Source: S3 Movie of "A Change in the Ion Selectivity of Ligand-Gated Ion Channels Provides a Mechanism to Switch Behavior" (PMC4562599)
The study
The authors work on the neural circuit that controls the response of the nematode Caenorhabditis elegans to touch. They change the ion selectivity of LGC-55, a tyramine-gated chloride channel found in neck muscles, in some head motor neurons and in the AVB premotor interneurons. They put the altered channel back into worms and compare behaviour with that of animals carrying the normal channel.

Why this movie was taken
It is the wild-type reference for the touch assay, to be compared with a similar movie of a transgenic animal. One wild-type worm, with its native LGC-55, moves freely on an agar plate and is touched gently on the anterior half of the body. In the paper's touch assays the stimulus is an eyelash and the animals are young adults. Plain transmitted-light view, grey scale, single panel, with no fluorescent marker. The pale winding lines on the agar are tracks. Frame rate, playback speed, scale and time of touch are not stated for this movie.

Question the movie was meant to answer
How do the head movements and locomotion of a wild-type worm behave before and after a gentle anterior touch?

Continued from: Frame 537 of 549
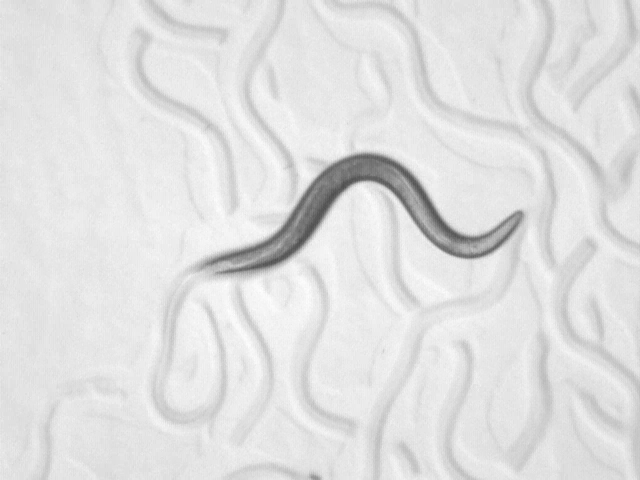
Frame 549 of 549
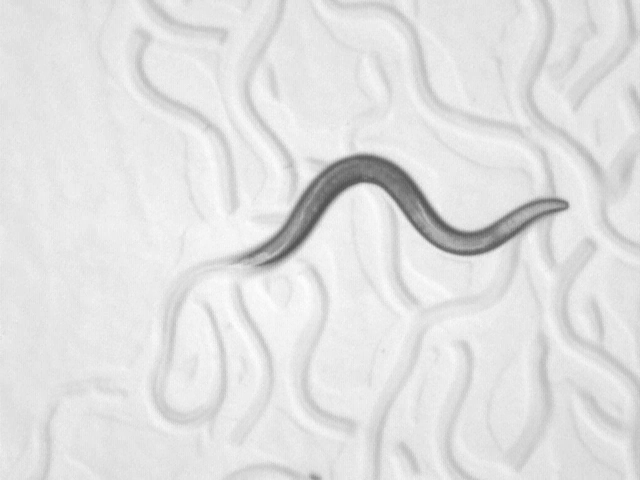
The worm keeps crawling forward to the end of the movie, and its head is starting the next swing. The nose and tail tip each advance by about a tenth of a body length while the trunk crests stay in place on the agar, so the forward wave still runs with little slip, as expected under AVB drive to B-type motor neurons.

The head unbends from its last curl, which stays behind in the neck, and the nose begins to tip back toward the side of the turn. The tip does not go smoothly: it tips, straightens, then tips again. These could be small foraging movements, which RMD neurons help drive in other work, though the nose is crossing an old groove that could also deflect it.

The sequence is now complete: swinging head with forward crawling, quiet head during reversal, then active turning and renewed swings. This is the native coupling expected if tyramine acts through LGC-55; only comparison with altered animals can assign it to the channel.

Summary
*C. elegans* crawls forward by making head bends that pass tailward as waves of muscle contraction. In other work, AVB drives this forward program, while gentle anterior touch engages AVD and AVA for backing. RIM then releases tyramine, which opens LGC-55 to quiet neck muscle and inhibit AVB.

From frame 1 to about 193, the worm crawled forward with a swinging head and little slip. The eyelash crossed it behind the head from about frame 178. Backing began near frame 195, before the hair left the neck near frame 202. Through frame 339 the worm backed continuously at about one hundredth of a body length per frame, roughly three times its earlier forward speed. The tail made new alternating bends while the head followed curves the body had already made.

From about frame 350 the neck bent actively while backing faded. Backing stopped near frame 360 and the worm moved forward through an omega turn. Head swings returned, and forward crawling lasted to frame 549 on a roughly opposite heading at about twice the pre-touch speed. Neither neurons nor tyramine were visible.

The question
The movie answers the behavioural question clearly for this one animal. Before touch, forward crawling is coupled to side-to-side head swings. After anterior touch, the worm reverses and stops adding head swings (frames 195–339): the head changes shape only along the body's path and leaves a single smooth groove. Active head bending returns as backing fades into the turn (frames 339–409), and regular swings return with forward crawling (frames 409–549), quicker than before touch.

The movie answers the mechanism only partly. The behaviour fits chloride entry through LGC-55, but it cannot show the channel, tyramine or AVB activity. One worm and one touch also give no measure of variability.

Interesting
First, touch changes speed as well as direction. Backing is about three times as fast as the earlier forward crawling, and the worm still crawls forward about twice as fast after the turn, with quicker head swings. A lasting arousal state may outlive head suppression. In other work, a tap has a similar effect, partly through FLP-18 peptide, which RIM releases along with tyramine [PMC8932558]. My confidence in the speeds is high for this worm; the cause is a guess. Repeating the touch in many wild-type, *flp-18* and tyramine-deficient worms would test it.

Second, the neck regains active bending about ten frames before backing stops. Head release may precede forward drive, perhaps because neck muscle or head motor neurons recover before AVB, or because FLP-18 excites neck muscle against tyramine. The order looks fairly secure; the cause is a guess. Joint calcium imaging of AVB and neck muscle could test it, as could restoring LGC-55 in one cell type at a time in mutants.

Third, the tail curls deeply during backing (around frames 231 and 295) and carves a new path; bends made during backing are about a third tighter than those before touch. Backing may set its own bend amplitude, although old tracks could contribute from frame 325. My confidence is low to moderate. Curvature could be compared between forward and backward crawling on smooth agar, with A-type neurons silenced by region.

